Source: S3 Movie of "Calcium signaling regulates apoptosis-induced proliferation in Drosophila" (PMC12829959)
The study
The authors work on apoptosis-induced proliferation in Drosophila larval eye imaginal discs, where cells that have started the apoptotic programme signal to their neighbours to divide. They co-express the pro-death gene hid and the effector-caspase inhibitor p35, giving "undead" cells that cannot finish dying, and ask whether calcium signalling has any part in this process.

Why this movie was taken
It is the undead sample (ey>hid,p35) in a set with two control genotypes (ey-Gal4 alone and ey>p35), filmed separately. One third-instar eye imaginal disc was dissected and filmed ex vivo in saline containing calcium, by confocal microscopy, in a single optical layer. The UAS-driven sensor GCaMP6s is made where ey-Gal4 is active, described as anterior to the morphogenetic furrow; it is brighter when cytosolic calcium is higher. The display is false-coloured, apparently from blue (low) to red (high), though the paper gives no colour key. Single panel; 600 frames at 1 s intervals, 10 min in total. No clock, scale bar or labels are visible in the frames supplied.

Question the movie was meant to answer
How does the cytosolic calcium signal behave over time in an undead disc, and where in the tissue?

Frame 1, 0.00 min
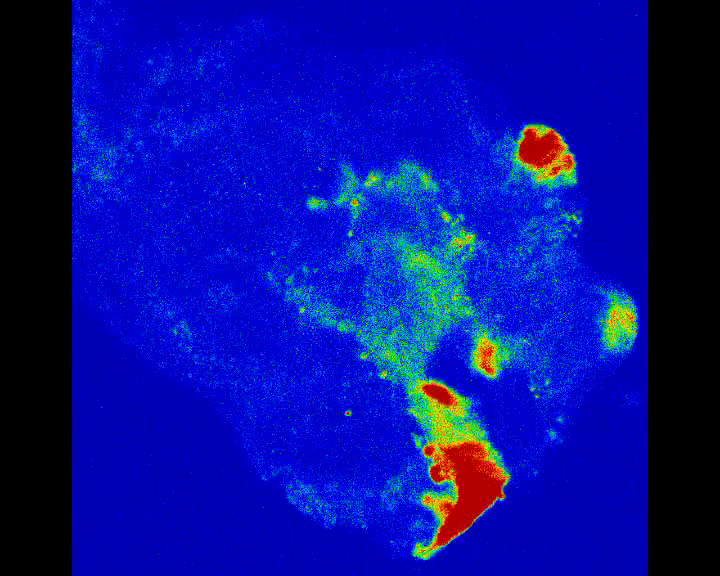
The eye imaginal disc is a folded epithelial sac in which undifferentiated cells divide ahead of the morphogenetic furrow and photoreceptor clusters form behind it. Here the ey-Gal4 cells are undead: in other work, Hid removes Diap1 and frees the initiator caspase Dronc, while P35 blocks the effector caspases, so Dronc, with Myo1D, promotes reactive oxygen species, JNK activity and mitogen release (PMC9754590). Calcium could plausibly feed into this, since Duox, one oxidase implicated, has calcium-binding EF hands. Epithelial cells normally keep cytosolic calcium low by pumping it into the ER and out of the cell; release from the ER or entry through plasma-membrane channels raises it, and gap junctions can spread the rise to neighbours. The movie asks whether undead tissue does this, and where.

At the start, the GCaMP6s signal is very uneven. Two groups of cells at the tissue edge saturate the display. The larger grades through a moderately bright neck to a saturated cap at its inner end and then into a dimmer band that runs inward; smaller bright groups sit elsewhere along the margin and inside. Most other tissue is dim, which may mean low calcium, little sensor expression or cells outside the optical layer. The brightest cells may be signalling, but dissection damage or dense sensor could also explain them; changes over time can help to separate these.

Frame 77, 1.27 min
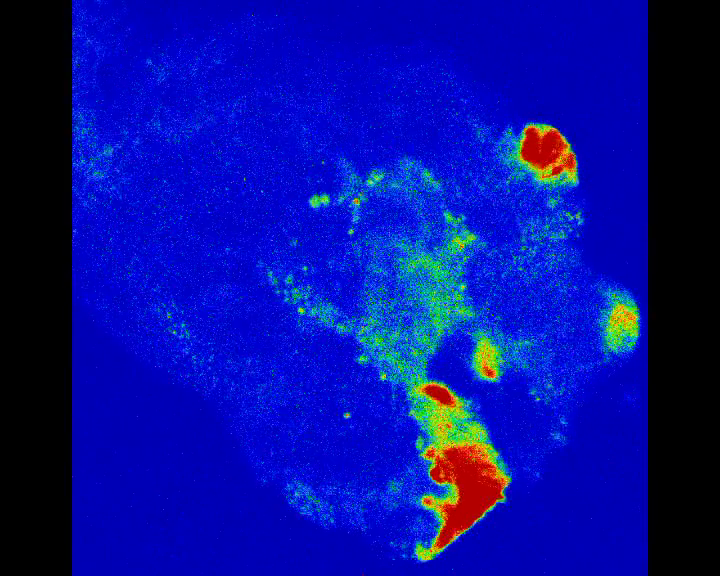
The undead disc already shows brief, local calcium rises on top of a lasting pattern. The clearest is in a short stretch of the oblique arm of the inner band: its GCaMP6s signal climbs from about 0.35 min, roughly doubles by 0.53 min and is back by about 0.9 min, without moving along the arm. A small patch beside the smaller saturated marginal group does the same, peaking near 1 min. A rise and fall over half a minute in tissue that stays in place fits store release or a pulse of entry that pumps then clear; bleaching cannot produce it, and passage through the optical layer is less likely.

No rise travels from the bright marginal cells into the dim epithelium, so coupling through gap junctions, if present, is not carrying a large signal. The saturated groups persist, which suggests sustained entry or leak, as in damaged or chronically stressed cells, or simply dense sensor; they could still fluctuate above the display limit. In the interior group beside the dark gap the strong signal shrinks toward one end, and the neighbouring inner band dims by about a tenth, through falling calcium, bleaching or slow drift.

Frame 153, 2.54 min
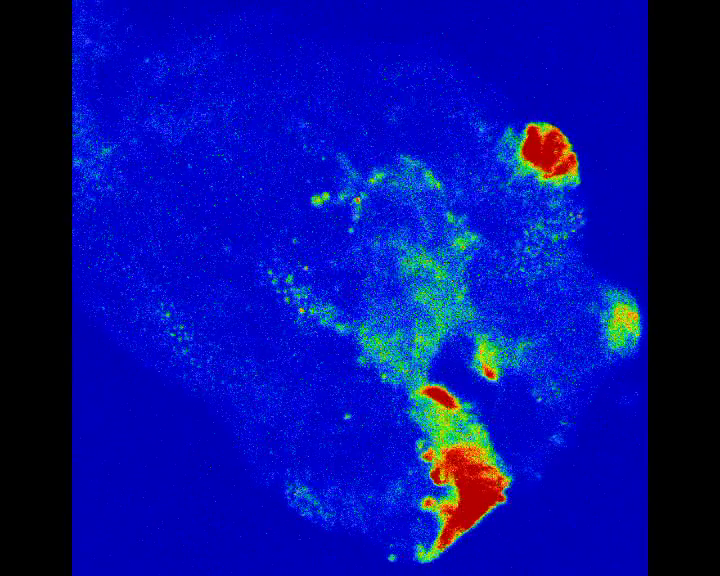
Cells next to the saturated cap, at the inner end of the large marginal group, now produce a strong, transient calcium rise. An arm of high GCaMP6s signal extends from the cap a short way into the neck within about 4 s at 1.7 min, holds for some 10 s and fades. As it declines, a second patch beside it brightens between about 2.0 and 2.1 min, and both are back down by about 2.25 min. Release in one small group followed about 20 s later by its neighbour could be local passage through gap junctions or a shared released signal, though two separate events would look the same. The rise goes no farther down the neck and does not enter the dim epithelium.

A patch on the edge of the smaller saturated group also flares for about 13 s near 2.0 min, so bright marginal tissue is active as well as persistently bright. This weakens dense sensor as the whole explanation, although the saturated cores themselves cannot be read. The large marginal group meanwhile loses some saturation at its inner side, through falling calcium, bleaching or drift, and the interior group beside the gap keeps its bright tip.

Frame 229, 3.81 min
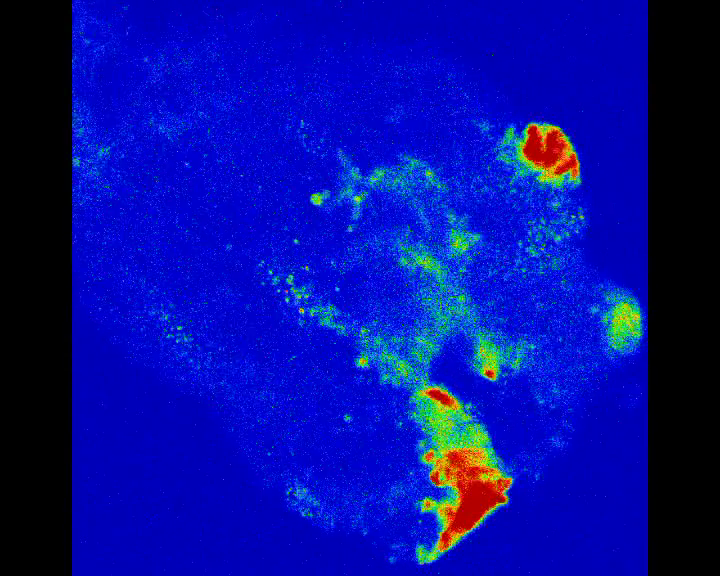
The undead disc now shows some of its strongest local calcium rises so far. A patch at the inner edge of the smaller saturated marginal group roughly doubles its GCaMP6s signal within about 6 s from 3.25 min, stays high for about 15 s and is back to its usual level by about 3.8 min, then leaves the tissue as it was. In the inner band, a short stretch of the strand running toward the interior group flares at 2.70 min for about 6 s and again, more weakly, at 3.68 min. Repeated rises in one place are hard to explain by debris or drift and fit cells that release stored calcium or open entry channels, clear it and fire again. Neither site starts a wave into the dim epithelium.

One cell-sized spot at the outer edge of the inner band brightens more slowly, from about 2.9 min to a peak near 3.65 min. It could be a slow rise in one cell or fragment, or material moving into the optical layer. Beneath these events the inner band thins into narrower strands, and the large marginal group and its inner cap lose saturated area. That slow, uneven loss fits tissue drift with bleaching, perhaps with falling calcium.

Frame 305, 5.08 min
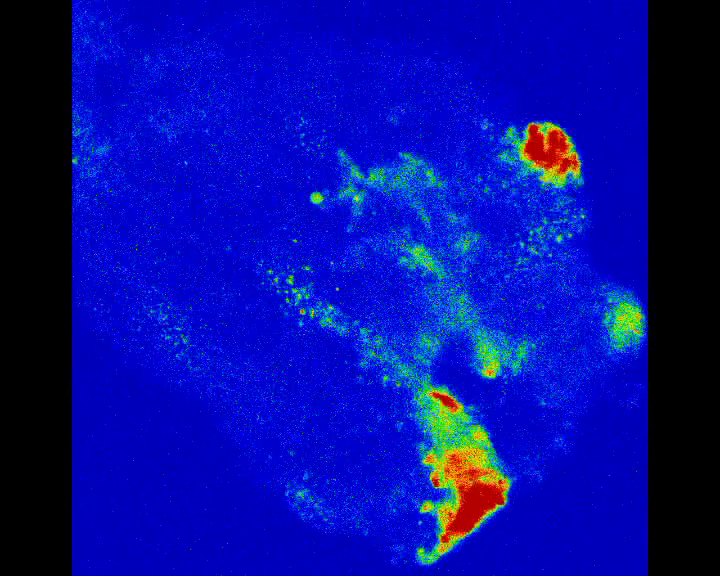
The strand running toward the interior group fires again and for longer: a short stretch rises at about 4.8 min, dips briefly near 5.0 min and is still raised at 5.08 min. This site has now risen repeatedly over a little more than two minutes, which favours cells with a recurring calcium release or entry over passing debris. A second site joins in the arm of tissue on the far side of the inner band, where a small patch more than doubles its GCaMP6s signal at 4.38 min, with a half-width of about 9 s. The two flares do not coincide and the tissue between them does not brighten in sequence, so they look independent.

The spot on the outer edge of the inner band fades gradually, to half its height by about 4.4 min and to background by about 5 min. A rise and fall spread over two minutes is much slower than the flares, so it could be a slow isolated calcium rise, but a cell or fragment crossing the optical layer would look the same. The interior group beside the gap gradually loses part of its saturated tip. The marginal groups remain saturated at their cores, so sustained calcium and dense sensor still cannot be separated there.

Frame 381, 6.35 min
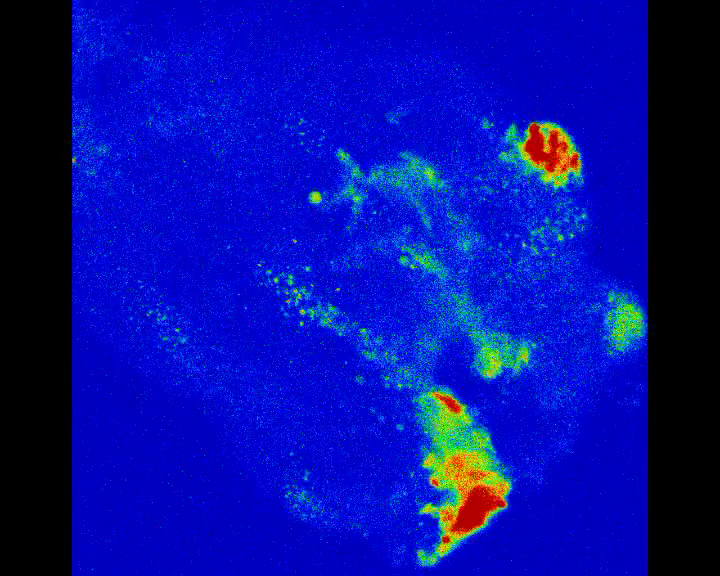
The interior cells beside the gap now show a brief calcium rise followed by a lasting one in their neighbours. A small, intense GCaMP6s spot appears between the group's inner and outer lobes at about 5.4 min, peaks at 5.5 min and fades by about 5.7 min. The outer lobe starts to rise about 8 s after the spot, while the spot is still bright, reaches nearly twice its former signal by 5.7 min and holds that level to 6.35 min. The inner lobe hardly changes and the surrounding tissue barely moves, so drift is unlikely.

This order would fit a release in one cell, through IP3 or ryanodine receptors or a burst of entry, followed by a rise in nearby cells through gap junctions or a released signal. Separate, closely timed rises could look the same. The cap of the large marginal group, across the gap, also flares twice at one end, at 5.58 and 6.17 min, for about 7 and 10 s. The first falls within seconds of the interior event but the second has no interior partner, so shared timing is probably chance. The strand rises again briefly at 6.03 min. None of these spreads into the dim epithelium.

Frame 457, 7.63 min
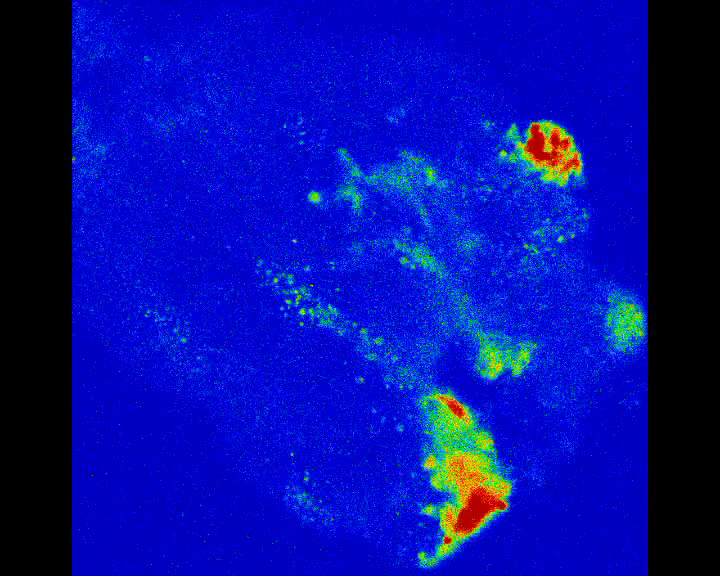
The smaller saturated marginal group gives this interval's largest calcium event. A patch at its inner border brightens within a few seconds at about 6.85 min, with no clear direction of spread, stays high for about 20 s and is back by about 7.2 min. Near-simultaneous brightening of the patch suggests cells that are tightly coupled or respond to the same trigger, or one large cell profile. The arm of tissue beyond the inner band also flares, from about 6.6 to 6.95 min, and the strand briefly at 6.73 min. Bright marginal tissue is therefore actively signalling at its borders, although its saturated core cannot be read.

The interior cells beside the gap let their calcium fall after the earlier event: the outer lobe keeps its raised GCaMP6s signal until about 6.5 min, loses most of the gain by 6.7 min, then climbs again from about 7.45 min and is still rising at 7.63 min. The inner lobe changes much less. A fall and return in one lobe cannot be bleaching, and with its surroundings nearly still, drift is a weaker explanation. Store release and refilling, or pulsed entry, would fit. No initiating spot is visible this time, so spread from cell to cell gains no further support, and the dim epithelium does not join in.

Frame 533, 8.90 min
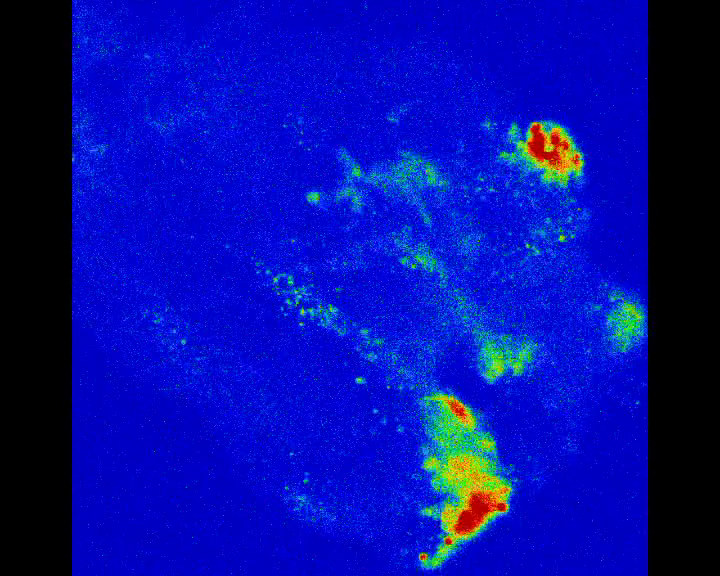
The undead tissue shows brief, local calcium rises at several sites within one minute, probably short store releases or pulses of entry that pumps quickly clear. The interior group's outer lobe peaks at 7.68 min and drops back within about 10 s. A short stretch of the strand flares at 7.85 min and is back down by about 8.0 min, in the same place where it flared earlier. An intense cell-sized spot then peaks in the interior group's inner lobe at 8.07 min and fades by about 8.25 min, and another appears in the outer lobe at about 8.63 min and is gone by 8.90 min.

A spot at the edge of the smaller saturated marginal group brightens at 7.8 min, vanishes and returns close to the same place at 8.43 min, which favours repeated firing over passing debris. The tissue between sites does not brighten in sequence, so these look like independent events.

At the tip of the large marginal group, a small round body that was already visible brightens sharply at about 8.0 min, then loses most of the gain over the next minute. Its sudden rise fits calcium entry or release in a single rounded cell or fragment, perhaps a damaged one, better than material moving into the layer.

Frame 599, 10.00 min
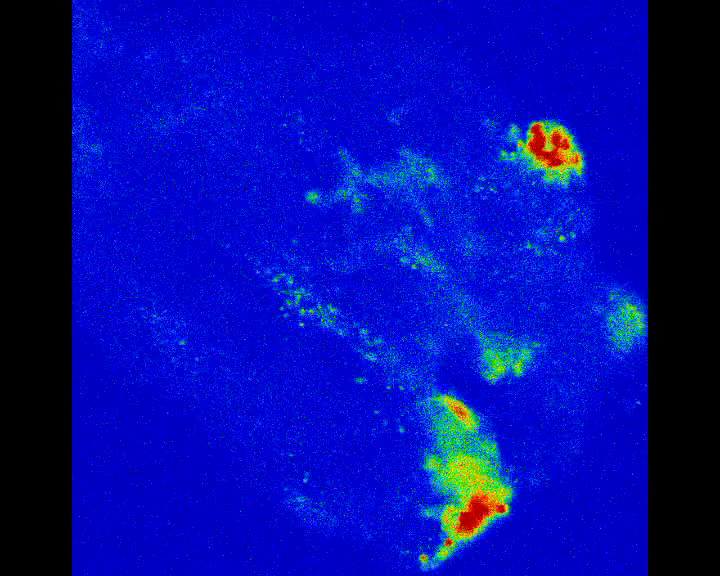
The undead disc ends the movie with one more strong, local calcium rise. A few cells on the strand running toward the interior group, just beside and overlapping the stretch that flared before, brighten together at about 9.2 min, peak by 9.26 min and are back to their usual level by 9.45 min. A half-width of about 9 s, with the tissue beside it unmoved, fits a short store release or pulse of entry that pumps clear. Neither the rest of the strand nor the interior group follows. A weaker flare, about 7 s long, appears at 9.45 min on the inner edge of the smaller saturated marginal group, where a much larger one occurred near 3.4 min, so this place too has been active twice.

The interior group's outer lobe loses about a fifth of its GCaMP6s signal after about 9.4 min and the inner lobe eases more gradually. The large marginal group and its inner cap keep losing saturated signal, through falling calcium, bleaching or drift. Over the whole movie, scattered local flickers sit on lasting regional differences, with no tissue-wide wave. Whether the undead state causes the flickers can only be judged against the control discs.

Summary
Epithelial cells keep cytosolic calcium low by pumping it into the ER and out of the cell. Store release or entry raises it, and gap junctions can pass a rise on. In this undead disc, GCaMP6s showed two behaviours. The first was a lasting regional pattern: marginal groups and an inner band stood out from dim epithelium throughout. The large marginal group's saturated area fell by about four fifths in 10 min, and the inner band's signal halved, while the smaller marginal group kept almost the same mean signal; this unevenness argues for tissue drift or falling calcium besides bleaching. The second was local flickering from the first minute to the last. Small patches rose within seconds, usually stayed up for about 6–25 s and recovered. They include the oblique arm (0.5 min), the cap of the large marginal group (1.8, 5.6 and 6.2 min), the smaller marginal group's edge (3.4 and 6.95 min), the interior group (5.5, 7.7 and 8.1 min) and the strand leading to it (repeatedly, last at 9.3 min). None spread across the tissue.

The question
The movie answers well in time and less well in place. Cytosolic calcium signal flickers asynchronously in small groups of cells, mostly within or beside the brighter tissue, about seven detectable events per minute. In other work, wing discs ex vivo can carry long-range waves that need IP3 receptors and the gap-junction protein Inx2 (PMC4980486), or spikes confined to neighbouring cells (PMC5317010); this disc shows only the second kind. The same detection found 72 events here, 45 in another undead disc (with a mock RNAi), 7 in ey>p35, 2 in ey-Gal4 alone and none in an undead disc with dronc RNAi. This fits a Dronc-dependent effect, but each is one disc, the display scaling may differ, and the controls have far less bright tissue. For equally bright tissue, the ey>p35 disc flickers about as often as this one, so more bright tissue may explain much of the excess. Steady brightness cannot be read as high calcium, because sensor amount, damage and depth also affect it, and the furrow cannot be placed confidently.

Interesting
1. One stretch of the strand leading to the interior group rose at about 2.7, 3.7, 4.8–5.1, 6.0, 6.7 and 7.85 min, roughly once a minute. It could be a few cells whose stores release and refill, or whose entry channels open in pulses. In gut stem cells, oxidative stress raises calcium through TRPA1 and RyR (PMC5451214), so these are candidates as well as IP3 receptors. Confidence in repetition is high, in mechanism low. Test: knockdown of each channel, and calcium-free saline, in longer recordings.

2. In the interior group, a cell-sized spot at 5.4–5.7 min was followed about 8 s later by a rise in the outer lobe that lasted nearly a minute. It might be short-range passage through gap junctions. Confidence is low, from one sequence. Test: Inx2 knockdown.

3. The marginal groups kept saturated cores while their borders flared. The cores could be sustained entry in stressed or damaged cells, or dense sensor. Confidence in the border flares is high, in the cause of the steady signal low. Test: a calcium-insensitive co-expressed fluorophore for ratio imaging, a death dye, and a lower-gain recording.

